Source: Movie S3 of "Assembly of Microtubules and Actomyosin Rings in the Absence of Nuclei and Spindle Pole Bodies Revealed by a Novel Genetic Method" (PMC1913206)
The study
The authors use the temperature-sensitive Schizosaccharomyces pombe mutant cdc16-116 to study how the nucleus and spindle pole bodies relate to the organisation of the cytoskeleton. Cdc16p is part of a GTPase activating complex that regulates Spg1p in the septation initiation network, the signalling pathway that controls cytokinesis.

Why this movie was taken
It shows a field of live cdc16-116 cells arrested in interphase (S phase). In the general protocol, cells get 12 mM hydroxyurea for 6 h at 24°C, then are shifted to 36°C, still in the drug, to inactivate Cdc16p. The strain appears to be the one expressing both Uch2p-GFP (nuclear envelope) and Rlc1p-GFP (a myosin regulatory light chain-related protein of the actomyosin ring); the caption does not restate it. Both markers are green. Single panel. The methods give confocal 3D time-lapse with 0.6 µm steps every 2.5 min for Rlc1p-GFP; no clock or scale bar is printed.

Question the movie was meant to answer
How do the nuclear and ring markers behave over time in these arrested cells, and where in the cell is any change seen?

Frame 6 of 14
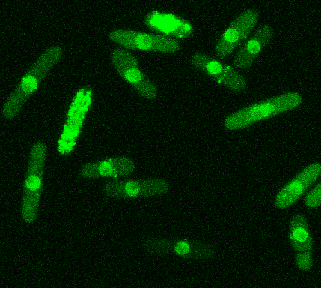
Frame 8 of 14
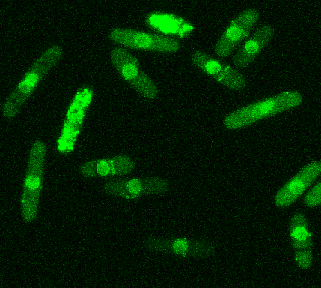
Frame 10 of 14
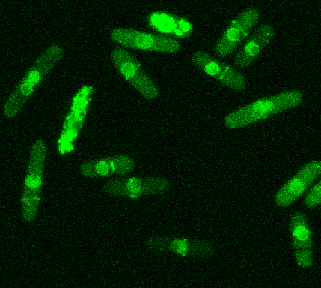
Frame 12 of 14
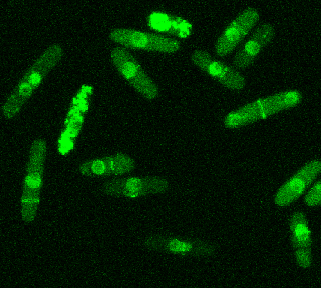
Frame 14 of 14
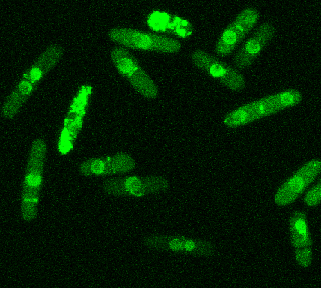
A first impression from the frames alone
A ring forms far from the nucleus and is straighter and more abrupt than nucleus-adjacent rings. Faint cortical specks become a line across the cell by frame 10 and a sharp one by 11, about a fifth to a quarter of the cell length from a central stationary nucleus. Rings beside nuclei pass through a longer clustered stage. Inference: away from the nucleus, clusters may align with less obstruction, or an unrestrained SIN may use another positioning cue. Another possibility is that the site marks an earlier nuclear position.

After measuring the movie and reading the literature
Off-centre yeast ring is real, not straighter
In 1 of 4 measured single-nucleus fission yeast cells, a contractile ring formed well away from a nearly still central nucleus, but it was not straighter than rings beside nuclei and was not shown to form more abruptly, and off-centre rings are what the paper says this movie shows.

First, what is missing: there is one distant ring, the film starts after the nucleus could already have moved, and there is no Mid1p marker. The cause of the ring's position therefore cannot be tested here.

When Cdc16p is inactivated, the septation network runs unrestrained and fission yeast build contractile rings in interphase. The first reader saw one long cell build its ring far from a central nucleus and judged it straighter and more sudden than rings beside nuclei.

The ring is real. Cortical spots on the lower half join into a line by frame 11, which persists to frame 14 and narrows from 16.5 to 13.5 px at the end. The other half of the cell shows nothing above z 3. The gap to the nuclear edge is 12-15.5 px, while the three other measured single-nucleus cells start at 2-5 px. So a distant birth site is seen in 1 of 4 such cells. The nucleus shifted only 2-4 px and never reached the site.

'Straighter' fails. The line residual is 0.44-0.75 px, against a median of 0.35 px for the four other rings, and the ring is tilted about 9 degrees. Frames from one cell are not independent, so this shows only that the claim has no support.

'More abrupt' is not established. Clear spots became a line in three frames, compared with four, three to five, and about six in the neighbours, and one in a mitotic cell. The target is nominally among the fastest single-nucleus cells, which favours the first reader, but the margin is about one frame, and weak earlier spots would lengthen it. It did have a clustered stage: from frame 9 to 14 the right side moved from 55 to 60 px while the left stayed near 61 px. That the same clusters moved is inferred.

In Movies S1 and S2 rings also arise in halves with no nucleus. They are faint, and the same measurement finds no straighter class. A nearby nucleus is therefore not required, as the paper already concludes.

The paper describes Movie S3 as showing acentric rings in S-phase arrest, and Figures 1, 2 and 4 contain no measure of gap, tilt or timing. In another fission yeast, off-centre rings in cells lacking Pom1p assemble more slowly.

Conclusion: an acentric ring of the kind the authors report. The added claims about straightness and abruptness are not supported. The larger gap and the one-sided shift of clusters are a weak lead from one cell, which would need cluster tracking with Mid1p in many cells filmed from before the temperature shift.

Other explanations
(a) Less obstruction away from the nucleus makes rings faster and straighter. Against: residual and tilt are larger, not smaller. For: 3-frame assembly is nominally short, within resolution. About 5%.
(b) The site marks an earlier nuclear position. The nucleus does not visit it in frames 1-10; earlier history is not filmed, so not excluded. In 2 of the 3 neighbours (pair upper, trio upper) the gap grows after the ring forms, while in the trio's left cell it grows and then shrinks again; in the target the gap is there from birth. About 10%.
(c) A nucleus-independent cortical cue. Compatible with rings in nucleus-free halves of S1 and S2; untested without Mid1p or Pom1p markers. About 10%.
(d) Artefact or overlapping cell. Against: fixed line for 4 frames, bounded by the cell, narrowing at frame 14. Under 2%.

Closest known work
PMC1913206 (opened in full; source and nearest): the same movie reported as acentric rings, plus rings without nuclei. Left as new: only the measured gap, tilt and one-sided cluster shift in one cell.
PMC2213707 (opened, passages): cdc16-116 cells in hydroxyurea septate in interphase; extra rings in nuc2-663 are straight, close to, or misoriented relative to the old division site. Same kind of ectopic ring; fixed cells, other mutant.
PMC4425460 (opened, passages): S. japonicus pom1-delta off-centre rings are largely orthogonal and assemble slower than control (18.3 vs 11.0 min); Mid1 is a nucleus-derived cue in S. pombe. Different species and mitotic cells.
PMC5863765 (opened, passages): spheroplast rings assemble equatorially in the absence of the usual cues. Different geometry.
PMC7814194 (opened, passages): actin cables and ring closure displace the nucleus in mitotic arrest. Bears on neighbouring nuclei, not the target.

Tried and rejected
The claim needs (1) many distant rings, (2) nuclear position before the temperature shift, (3) Mid1p or Pom1p markers: none can be run on these files. Run: straightness, tilt, timing, side-resolved position, ring width, and rings in S1/S2.
The first ring finder picked noise before frame 9 and let the ring bias the nuclear fraction; replaced by a check. In frames 1-7 a check reports 'rings' from 3-4 scattered lanes; treated as noise. The half-cell detector is contaminated by the nucleus in neighbours when they overlap, so their early values there are not used. In the mitotic cell nuclei are dim and split, so its gap is not used. One residual of 2.05 px (trio left, frame 8) went against the comparison and is included in the median. In S1/S2 nucleus-free rings are faint: 5 or more lanes in only 3 frames of S1 (tilts 6, 1, -18; residual 0.5-1.3 px) and 8 of S2 (residual 0.4-3.0), overlapping the nucleate rings (mostly 0.3-1.6), and some nucleate windows pick noise. That test cannot rank them, and shows no straighter class. The 2.5 min interval is from Methods; no scale bar, so pixels are kept. Literature searches found no near-versus-distant straightness comparison.

